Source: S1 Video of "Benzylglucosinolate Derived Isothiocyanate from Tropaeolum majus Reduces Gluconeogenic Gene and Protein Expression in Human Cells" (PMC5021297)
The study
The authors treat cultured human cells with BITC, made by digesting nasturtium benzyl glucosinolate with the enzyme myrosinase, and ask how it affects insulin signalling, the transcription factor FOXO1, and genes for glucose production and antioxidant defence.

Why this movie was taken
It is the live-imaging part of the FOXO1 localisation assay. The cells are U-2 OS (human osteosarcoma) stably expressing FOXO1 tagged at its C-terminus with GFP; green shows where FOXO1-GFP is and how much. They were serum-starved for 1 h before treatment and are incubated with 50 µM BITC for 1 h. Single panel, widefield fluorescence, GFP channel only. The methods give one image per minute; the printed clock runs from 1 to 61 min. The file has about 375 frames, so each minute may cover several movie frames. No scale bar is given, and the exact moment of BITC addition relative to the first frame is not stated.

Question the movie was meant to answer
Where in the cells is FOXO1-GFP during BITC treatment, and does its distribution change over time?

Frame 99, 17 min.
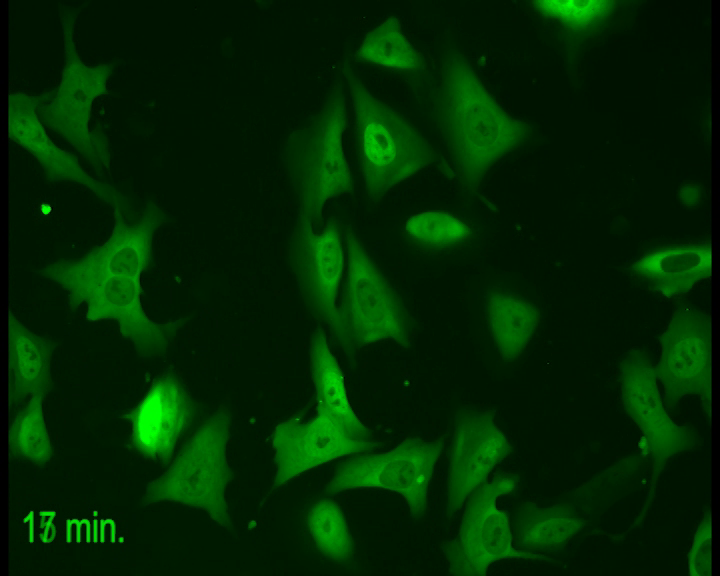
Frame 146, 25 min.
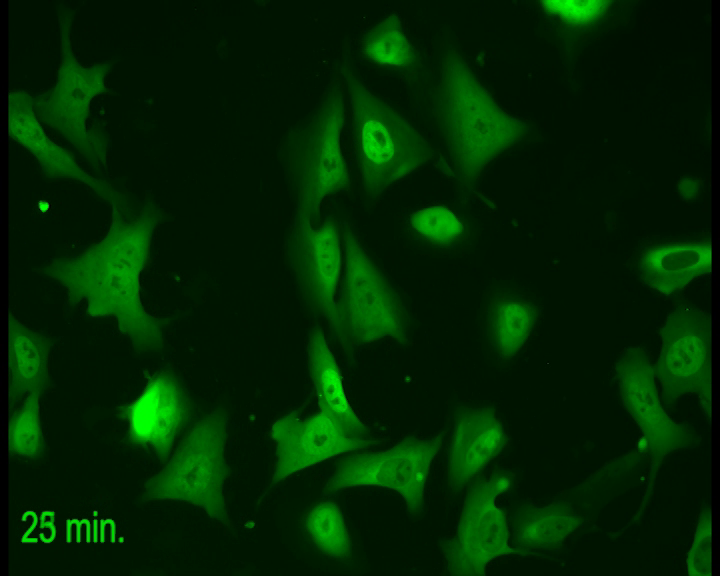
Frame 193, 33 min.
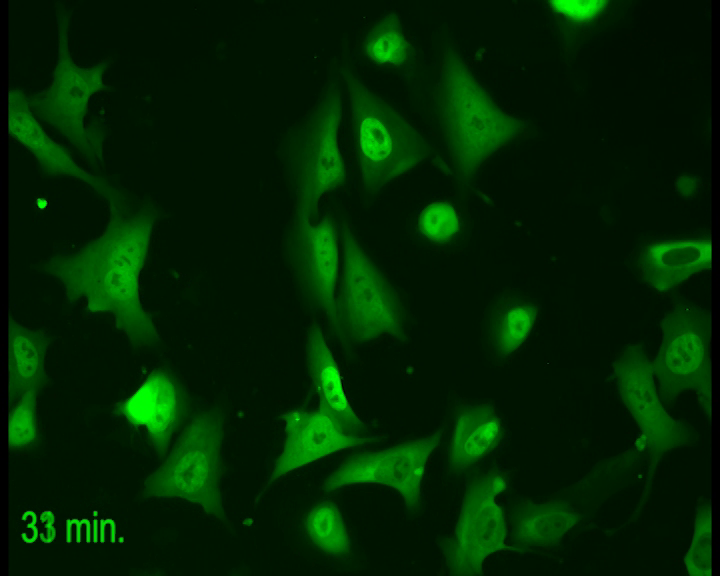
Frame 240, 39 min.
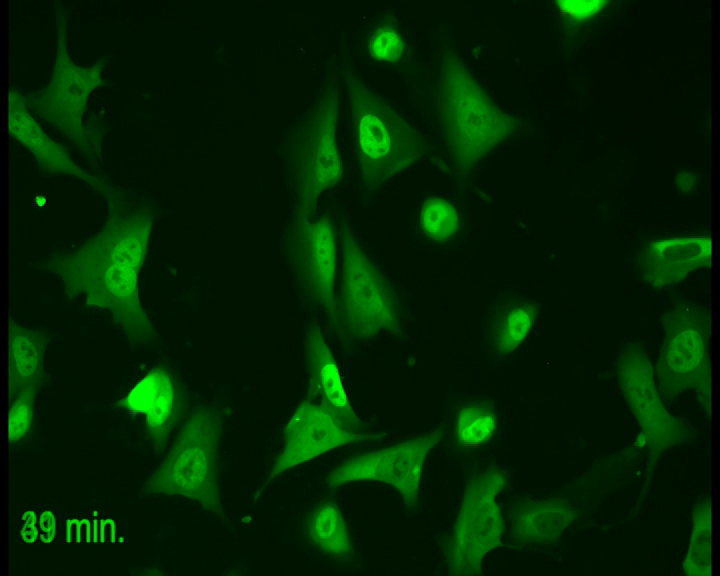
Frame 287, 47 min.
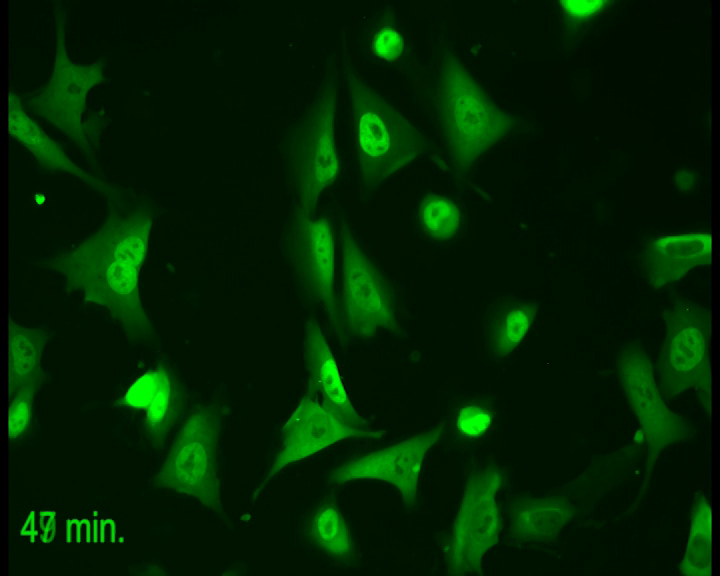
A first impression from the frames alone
FOXO1-GFP fills this nucleus and then leaves it again while exposure presumably continues. Seen: the nucleus approaches the cytoplasmic level at about 13 min, is clearly darker again by about 39 min and stays dark to the end, while most neighbours keep a nuclear excess. The cell does not round up, so thickening is a weaker explanation. Inference: export or cytoplasmic retention recovers in this cell, for example through renewed AKT signalling, glutathione resynthesis or loss of BITC from the medium. A monotonic electrophile effect would not predict this. Focus change in a dim cell could mimic it.

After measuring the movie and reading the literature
FOXO1 enters three nuclei, then partly leaves
During one hour of treatment with a nasturtium mustard-oil compound, 3 of 24 tracked cell nuclei filled with the FOXO1 protein and then lost a sixth to a quarter of that signal, while the other 21 mostly kept filling or held level; why is untested.

First, what could not be tested: there is no vehicle movie, z-stack, nuclear dye or kinase or glutathione readout. The cause of what follows is therefore unknown.

FOXO1 moves from cytoplasm to nucleus under stress, and BITC drives this in the movie. The question is whether one dim, flat cell at lower right reverses. It does. Its nucleus starts darker than its cytoplasmic rim, fills until about 20 min (frame 112), then darkens until about 36 min (frame 218): 47, 62, 45 units above background. The 27% fall holds for ten choices of region and background and far exceeds noise.

Could it be lost cytoplasm above the nucleus, and not lost nuclear protein? FOXO1 is largely kept out of nucleoli, so such a layer should dim nucleolus and nucleoplasm equally and leave the step between them unchanged. The step falls 36%. Fixed debris stays sharp, and other nuclei rise in the same frames. Net exit is the best reading.

Counting matters. Of 24 tracked nuclei, 3 reverse clearly: the target, M and U, with steps down 36%, 33% and 22%. Two fall 12% and are not counted; 19 fall 7% or less. U depends on tracking, from -26% to about -18%. So this is a minority behaviour.

Some measurements go against a larger claim. The target brightens again late, to 53.5, but its nucleolus brightens equally and the step does not recover, so this is mostly thickness. I withdraw a refilling cycle there; in M it is ambiguous because that cell contracts. Signal in a fixed window around the target falls 6%, and only about a third of the nuclear loss reappears beside the nucleus, though the window is clipped. A pause between two rises is found in 5 of 24 nuclei by a criterion set afterwards, and is no firm result.

The paper cites this video only for movement into nuclei. Figs 1-4 give fixed fields and population means, with reversal only by insulin and block by NAC; S1 Fig concerns other cells. The nearest known result is FOXO1 in single cells after bolus H2O2, which enters and later leaves, with clearance likely required. Diethyl maleate, also thiol-reactive, traps FOXO1 in nuclei. What is left as new is the stressor, the cell type and the speed, in 3 of 24 nuclei of one movie. The first reader's rise and fall are right; the causes offered remain untested, and a decaying electrophile dose would predict reversal easily.

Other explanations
1) Loss of overlying cytoplasm or change in cell thickness: as the sole cause of the fall about 7%. Against: the nucleolar step falls 36%, 33% and 22%. It is the BEST explanation of the target's late rise and probably of much of M's. A change of nuclear height could lower the step too; the target nucleus narrows (nucleolar spacing about 17 to 13 px by eye), which argues for taller, not flatter. 2) Focus change, about 5%: would also lower the step, but the nuclear edge is crisper at the trough, and nucleolar relative contrast is 0.42 (fr 110) against 0.35 (fr 217) and 0.40 (fr 240), a small dip; debris spots A and C are stable, while spot B blurs as it drifts. 3) Bleaching, display scaling or compression, below 3%: field total falls about 7% over the whole movie and other nuclei rise. 4) Tracking error, below 3% for the target; U varies, -26% with interpolated and about -18% with hand-placed centres. 5) Spontaneous FOXO1 shuttling unrelated to BITC: open, no vehicle movie. 6) Leakage from a dying cell: target stays spread with intact nuclear border; not excluded by a viability dye.

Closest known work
Nearest: PMC11039679 (opened at selected passages): single-cell FOXO1-mVenus in MCF7 and MCF10A after bolus H2O2 enters the nucleus within an hour and later exits; duration varies by cell and dose; H2O2 clearance is likely required for exit. Same: stress-driven entry then exit with cell-to-cell variation. Left as new: an isothiocyanate, U-2 OS cells, and exit starting within the first hour (target about 20 min) in 3 of 24 nuclei. PMC6156746 (opened at selected passages): diethyl maleate, a thiol-reactive glutathione depleter, traps GFP-FOXO1 in nuclei of HEK293 and HepG2 at fixed times; no spontaneous exit in the passages read. PMC5147912 (opened at selected passages): small-molecule FOXO relocation in U2OS; no reversal in the passages read. PMC3310839 (abstract opening only): BITC and FoxO1-mediated autophagic death in breast cancer cells. PMC5021297: the source.

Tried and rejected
Withdrawn after the new test: that the target refills, and that the response is a two-wave, in-out-in cycle. A pause between two rises met a criterion chosen after seeing the curves in only 5 of 24 nuclei (K, M, N, Q, target), two of which are the reversals themselves, and late rises can be thickness; I earlier spoke of 'many', which was too wide, and I is not among them. The first whole-cell totals leaked along a neighbour in several frames, so a fixed window was used, which shows a 6% fall, not a flat total. Rejected as sole causes: focus drift, bleaching, ROI placement, lost overlying cytoplasm. The early frames are heavily compressed and the third and fourth include a corrupted one, so the baseline is frame 30. Far-annulus ratios in a check can include neighbours; they show the target above 1 throughout, contrary to the rim ratio, because that annulus samples thin cytoplasm.

